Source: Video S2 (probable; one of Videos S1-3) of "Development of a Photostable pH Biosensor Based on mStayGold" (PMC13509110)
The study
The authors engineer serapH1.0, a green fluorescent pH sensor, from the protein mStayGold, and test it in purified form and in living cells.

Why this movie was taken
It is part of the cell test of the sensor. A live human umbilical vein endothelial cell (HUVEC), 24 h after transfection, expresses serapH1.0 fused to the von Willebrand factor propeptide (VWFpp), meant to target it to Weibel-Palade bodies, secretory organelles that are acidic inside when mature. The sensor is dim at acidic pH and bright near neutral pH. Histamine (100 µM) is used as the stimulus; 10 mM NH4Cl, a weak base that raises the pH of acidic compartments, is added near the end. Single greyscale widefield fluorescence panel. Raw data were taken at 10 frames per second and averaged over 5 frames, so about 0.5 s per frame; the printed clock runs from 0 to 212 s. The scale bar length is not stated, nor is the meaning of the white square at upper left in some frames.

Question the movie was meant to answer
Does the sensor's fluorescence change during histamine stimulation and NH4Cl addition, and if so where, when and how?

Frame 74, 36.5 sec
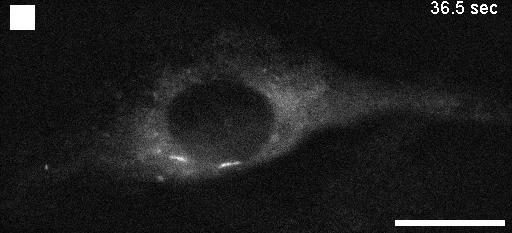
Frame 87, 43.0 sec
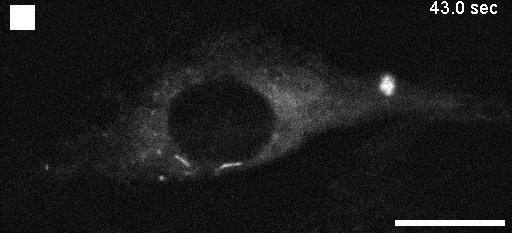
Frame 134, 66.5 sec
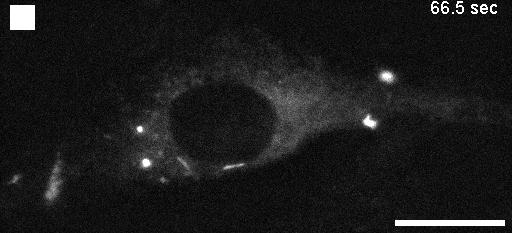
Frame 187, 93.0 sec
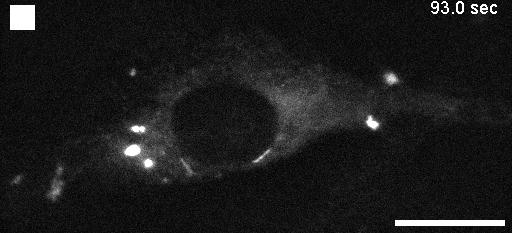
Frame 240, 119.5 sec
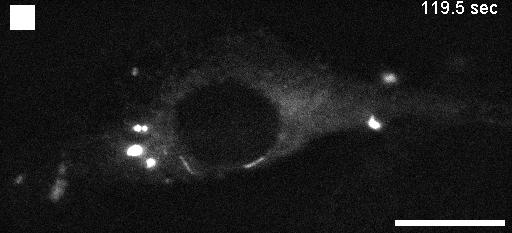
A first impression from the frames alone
A granule lights up as a rod and takes about 1.5 s to become an oval: neutralisation and shape collapse are separated in time. Frames: nothing is seen at 70.5 s, a rod appears at 71.0 s, and a swollen saturated oval is present by 72.5 s. Established: the earlier notes cite collapse within 30-200 ms of fusion (PMC4169479), so this is slow. Inference: a narrow pore may first pass protons, and the VWF tubules loosen or the pore widens later. If so, the sensor resolves two steps that other cargo labels merge. Saturation and 0.5 s averaging limit the timing, and only one event shows it.

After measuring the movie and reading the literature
A rod-shaped granule brightens, then collapses within a second
One long secretory granule in a blood-vessel cell lights up while still rod-shaped and draws into a fat oval in under a second, one end first, much as others have already described for these granules.

Untested first: no membrane marker, external dye or unaveraged data exists here, so where the pore opened and why the collapse was delayed cannot be tested. One long rod, of 56 filtered onsets in three movies, shows the event.

Weibel-Palade bodies are rods because VWF is packed in tubules at acidic pH. After fusion the lumen neutralises, the tubules loosen and the rod collapses and swells. The finding says these two steps are 1.5 s apart.

The event is real. Nothing stands at the site before frame 143, when a thin rod about 3 µm long appears. Frame 144, not described by the first reader, holds a wedge: one end fat, a thin tail still reaching the far tip. In frame 145 (72.0 s) the tail is gone and the aspect ratio is 1.74; by 146 it is 1.50, and then the oval only fattens. The long rod is thus lost in under 1.0 s. Clipping does not explain it, because rods lit by NH4Cl clip too and stay rods.

Is it slow? I simulated a rod turning at once into the oval, averaged and clipped like the movie. Rod lives of 0.5-0.6 s fit best, and 0.2 s or less fits about twice as badly. This went against my own first view that averaging could hide a normal 30-200 ms collapse. A rougher flux estimate gives 0.3-0.4 s. So brightening does lead collapse here, by roughly 0.3-0.7 s, in a simple model and a single event.

The wedge suggests a cause. The lower-left end stays fixed and swells first, and the far end is drawn in. Tip-end fusion in histamine-stimulated HUVEC looks like this, with a far part that often stays elongated for a few seconds (PMC9167223). A rod phase before collapse (PMC4169479) and a restricted first pore (PMC3843139) are also published.

Against generality: two onsets at least 10 px long in the other movies did not round, and of elongated onsets only 9 of 19 became clearly rounder, one of them a merge. Most are too small to judge.

The source text reports abrupt flashes and intensity traces, not shape. Supplement pages 2 and 3 show no exocytosis images, and Figure 5 could not be opened.

The first frame is brighter at the end that swells, but control rods do not make that distinctive. This is a known kind of fusion with an overestimated delay.

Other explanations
1. A normal 30-200 ms collapse, made to look slow by averaging and clipping (about 15%; my first estimate of 45% did not survive the test). For: frame 143 may hold one or two lit raw frames; the step models are crude; a gradual swelling was not modelled. Against: rod lives of 0.2 s or less fit frame 144 about twice as badly as 0.5-0.6 s.
2. Whole-organelle delay behind a long-lived narrow pore, not tied to a tip (about 15%). For: modelled delay of 0.3-0.7 s; known restricted pores. Against: nothing here reports the pore, and frame 144 swells at one end first.
3. A second granule supplies the oval (about 5%). For: paired spots occur, e.g. frame 148. Against: the change is continuous and in place.
4. Saturation spread alone (under 3%). Against: NH4Cl-lit rods clip and stay rods, e.g. 22.3 x 3.9, 27.2 x 5.0, 31.4 x 5.6 px in frames 382, 385, 391 (partly merging), while this granule shortens as it widens.
5. Focus, drift or splice (under 2%). Against: neighbouring spots are unchanged in frames 138-161.

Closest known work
Nearest: PMC9167223 (opened), VWF-EGFP in HUVEC with histamine, 4 fps. Same: one end becomes a round fusion spot while the far part stays elongated before collapsing into it. Differs: no pH sensor in the passages read; tail lasts 'a few seconds', here under 1 s.
PMC4169479 (opened): rod for 30-200 ms, then spheroid and swelling. Differs: my modelled rod life is longer, in one event.
PMC3843139 (opened): narrow pore first; EGFP rise lags the current spike, attributed to proton buffering. No brightening-to-shape delay in the passages read.
PMC3214045 (opened): fusion scored by abrupt fluorescence and shape change; no separate timing in the passages read.
PMC2277235 (cited for the 30-200 ms) and PMC2673312: not available.
Left as new: only one example with serapH and a rough 0.3-0.7 s rod life.

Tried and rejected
My first conclusion that the published 30-200 ms could fit this event equally well: weakened by the forward simulation. Blob fits to recover the clipped peak (about 390-940 from frame 145 on): poorly constrained, used only as rough fractions. End-to-end gradient as evidence of a neutralisation front: control inconclusive. Raw event lists include clock digits and debris; only the filtered table in a check is counted, and it may still hold moving granules. The main figure could not be opened.

